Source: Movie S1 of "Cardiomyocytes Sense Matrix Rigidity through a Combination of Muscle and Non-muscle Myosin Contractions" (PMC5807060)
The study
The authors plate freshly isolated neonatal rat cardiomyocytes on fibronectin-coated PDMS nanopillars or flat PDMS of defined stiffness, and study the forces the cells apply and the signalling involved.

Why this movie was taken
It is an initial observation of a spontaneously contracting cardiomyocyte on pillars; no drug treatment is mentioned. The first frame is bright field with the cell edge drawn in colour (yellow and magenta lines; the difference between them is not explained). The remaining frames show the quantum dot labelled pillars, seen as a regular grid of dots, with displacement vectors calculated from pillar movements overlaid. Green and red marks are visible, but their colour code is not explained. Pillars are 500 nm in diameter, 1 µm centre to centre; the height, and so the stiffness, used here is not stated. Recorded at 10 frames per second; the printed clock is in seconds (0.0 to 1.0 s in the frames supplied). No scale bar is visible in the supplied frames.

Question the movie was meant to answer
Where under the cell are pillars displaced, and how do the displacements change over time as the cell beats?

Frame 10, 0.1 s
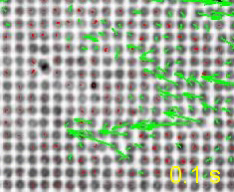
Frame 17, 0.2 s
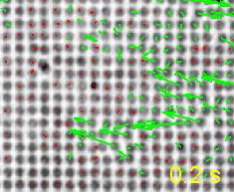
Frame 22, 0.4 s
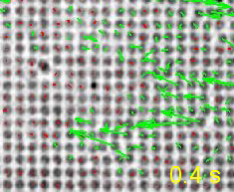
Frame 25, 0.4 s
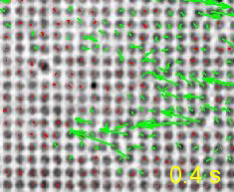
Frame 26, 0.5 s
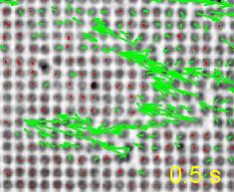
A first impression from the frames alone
Upper-flank adhesions carry load almost only during contraction, while the lower flank and narrowing end are loaded in both states. Seen: from 0.1 to 0.4 s and at 0.8 s, long vectors sit at the narrowing end and lower flank but the upper flank has only short ones. At 0.5, 0.7 and 1.0 s the upper flank gains long vectors and a gap opens beside it. Established: non-muscle and sarcomeric myosin can both load integrin adhesions. Inference: one cell may hold adhesions with steady load plus a beat and adhesions with cyclic load alone. Molecules that respond to force, such as talin, would then see different stretch histories micrometres apart. The side with low resting load faces the probable neighbour, so a cell contact might replace resting matrix traction there.

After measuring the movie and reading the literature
One flank pulls more weakly between beats
In one beating heart cell the side nearest a probable neighbour pulls more weakly on its pillars between beats than the other side, but half of its measurable working pillars are still clearly pulled at rest, so 'loaded almost only during contraction' is too strong.

What cannot be tested comes first. This is one cell in one movie, with no raw displacement table, contact marker or inhibitor, and the other three movies cannot show the contrast: two are diastole-only and one has no pillar vectors. Motor, adhesion type, talin state and any effect of the neighbour are untested.

A cardiomyocte pulls on the pillars beneath it between beats and pulls harder in each contraction. The first reader saw long resting arrows at the narrow end and lower flank but short ones on the upper flank. That contrast is real: in 5 of 5 relaxed time points the upper pillars are shifted less on average (0.92-1.01 px) than the lower (1.48-1.65) or tip pillars (2.1-2.2); pillars outside the cell read 0.64-0.75.

'Almost only during contraction' is too strong. Of 12 engaged upper pillars, 6 rest above the background 95th percentile, against 14 of 19 lower ones. Nearly beat-only pillars are 1 of 12 above and 3 of 19 below. The arrows exaggerate the difference: the upper rest/contracted area ratio falls from 0.33 to 0.10 with the arrow size counted, while the lower stays near 0.4.

Whether the resting share of the beating load differs is undecided. Uncorrected medians were alike (0.46 and 0.52, p=0.32). Noise-floor subtraction favours a lower upper share (0.30 v 0.58, interval excluding zero), but four lower pillars read larger at rest than contracted, an apparent tracking failure. Without them it is 0.30 v 0.42, interval just including zero, and projection on the contraction direction gives 0.34 v 0.38. Contracted arrows also hide many pillars.

The movie is not an untouched recording: 0.6, 0.9 and 1.1 s share one image, as do 0.1 and 1.2 s. The states compared are distinct, but the timing of partial relaxation should not be read from it.

I favour a graded resting load with a beat load added, weaker above. The source paper already has the core: its legend reports edge forces in systole and diastole, Fig. S7A shows edge pillars with lasting load beside pillars that move mainly in systole, and Fig. 4E models steady plus oscillating force. Fig. S2B shows diastolic load on single pillars changing over hours, so a weak flank may be temporary. The neighbour's vectors persist between beats (0.91-0.95), which does not fit contact simply removing resting traction, but one cell cannot decide it. What is left as new is one weakly resting flank in one cell.

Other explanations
(a) Flank-specific loading: upper adhesions truly have a smaller resting share (about 25%). For: arrow area at six of six cut-offs; floor-subtracted and raw shares. Against: gone or uncertain after dropping inverted readings or projecting on the contraction direction; 6 of 12 upper pillars loaded at rest; beat-only pillars not confined to the upper flank.
(b) As (a), and caused by a neighbour replacing resting matrix traction (about 5%). For: the weaker flank faces the magenta outline. Against, weakly: drawn outlines are partly apart; the probable neighbour's own vectors persist between beats (0.91-0.95). Untested: one cell, no contact marker.
(c) Display or tracking artefact only (about 5%). For: cut-off sensitivity, lost pillars. Against: weaker upper resting shift in pillar images in 5 of 5 relaxed time points, when arrows hide few pillars.
(d) Drift or focus: unlikely, pillars outside the cell stay at 0.64-0.81 px, although after offset correction the noise floor is somewhat higher in contracted frames (0.76 v 0.99 px).

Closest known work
Nearest, opened: PMC5807060 (source). Same: resting plus beat load, and pillars in one cell that differ in it (Fig. S7A). Left as new: only that one flank of one cell, beside a probable neighbour, rests at lower load.
PMC12412656 (opened, passages): same group restates a non-muscle baseline during diastole with myofibrillar force added cyclically; no flank comparison in the passages read.
PMC5884520 (opened, passages): patterned stem-cell-derived cardiomyocytes displace the substrate most at their ends, as at the tip here; force is relative to baseline, so resting load is not addressed in those passages.
PMC5988567 (abstract only): matrix adhesions are disassembled at neural crest cell contacts; similar in kind to the neighbour idea, different migrating cells.

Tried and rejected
Green area in rough boxes gave similar fold changes on both flanks; boxes mixed regions, replaced by outline-based regions. Symmetric pillar search jumped to adjacent pillars; replaced by a bounded inward-biased search, which itself assumes direction. Equality of resting share withdrawn after noise-floor, projection and bootstrap tests. Masking control run. Seven literature searches found no cardiomyocyte study comparing neighbour-facing and free flanks at rest and in contraction.

